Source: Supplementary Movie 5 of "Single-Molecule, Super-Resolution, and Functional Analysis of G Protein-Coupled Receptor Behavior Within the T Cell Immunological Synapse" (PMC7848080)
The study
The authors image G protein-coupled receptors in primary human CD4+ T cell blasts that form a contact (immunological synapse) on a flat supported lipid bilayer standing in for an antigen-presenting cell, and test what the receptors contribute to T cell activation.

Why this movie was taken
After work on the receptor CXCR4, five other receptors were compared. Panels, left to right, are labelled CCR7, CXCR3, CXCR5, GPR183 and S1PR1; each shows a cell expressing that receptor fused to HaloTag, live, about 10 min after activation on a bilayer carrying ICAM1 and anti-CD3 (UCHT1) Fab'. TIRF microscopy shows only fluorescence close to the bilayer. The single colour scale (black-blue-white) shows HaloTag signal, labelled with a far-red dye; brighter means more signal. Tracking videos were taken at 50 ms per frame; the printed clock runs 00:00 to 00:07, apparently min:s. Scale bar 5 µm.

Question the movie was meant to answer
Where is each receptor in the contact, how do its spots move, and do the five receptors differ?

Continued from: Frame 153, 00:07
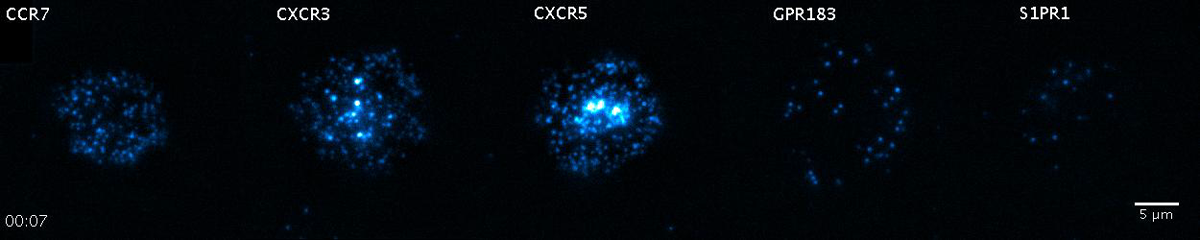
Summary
The activated T cells arranged five migration receptors differently within their synapses, and two of them slowly moved receptor inward beneath rapid local exchange. The CXCR5 cell kept two dense central patches in place from 00:00 to 00:07 while dim outer spots reshuffled within fractions of a second, as diffusion would produce. Its longer-lived outer spots crept toward the centre at about 0.09 µm/s; one below the centre travelled about 0.8 µm and faded at the central zone's margin near 00:06–00:07. The inner contact's share of signal rose from about 27% to 32%. The CCR7 cell did the same at about 0.06 µm/s: its rim dimmed by more than half while its inner share rose from about 13% to 19%, partly filling a sparse centre that already held a few steady spots. The CXCR3 cell kept bright sites fixed with no consistent inward drift, gained a new site within about 0.2 s at 00:05, and merged its upper pair by 00:07. GPR183 and S1PR1 stayed sparse and mainly peripheral and lost over 40% of their spots, probably largely through bleaching. The main patterns were already established when recording began.

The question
The movie answers the location question fairly clearly for these cells and the motion question partly. CXCR5 concentrates centrally, CXCR3 combines central or midway clusters with broad scatter, CCR7 is dispersed around a sparse centre that partly fills, and GPR183 and S1PR1 are mostly peripheral. Three kinds of motion appear. Dim or sparse spots diffuse: GPR183 and S1PR1, the easiest to follow, spread almost in proportion to time, at roughly 0.1 µm²/s, with some slower spots. CXCR3, CXCR5 and CCR7 also have held spots. In CXCR5 and CCR7 these held spots drift inward; in CXCR3 they do not, and too few are available to decide for GPR183 and S1PR1. Crowding makes spot identities uncertain in the three denser cells. One cell per receptor, different densities and bleaching prevent ranking the receptors or generalising, and the movie does not test whether they affect activation.

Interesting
First, CXCR5's slow inward movement comes from all sides and matches the mean actin flow measured in other T cell synapses, 0.088 µm/s (PMC2912367). CXCR4-expressing cells in a companion movie also move held spots inward at about 0.05 µm/s, and weakly so even without anti-CD3. I am confident of the movement, but only moderately that actin flow rather than contraction of the contact drives it. A two-colour actin marker, with flow stopped by drugs, would test this.

Second, CXCR3's held sites do not share the drift, yet one appears abruptly and others change brightness independently. Vesicles arriving beneath the membrane would fit, as would capture of surface receptor. Confidence in the mechanism is low. A membrane-impermeant HaloTag dye, pH-sensitive tag or clathrin and endosome markers would distinguish these.

Third, CXCR5 and GPR183 cells have small outer areas where receptors meet and part: one CXCR5 patch recurs at the same place between 00:03 and 00:07 beside a nearly empty gap, and three GPR183 spots merge for about 0.9 s before separating. Local corrals, membrane lift-off or chance meetings could contribute. A membrane dye, interference reflection microscopy and mild actin disruption would test them.

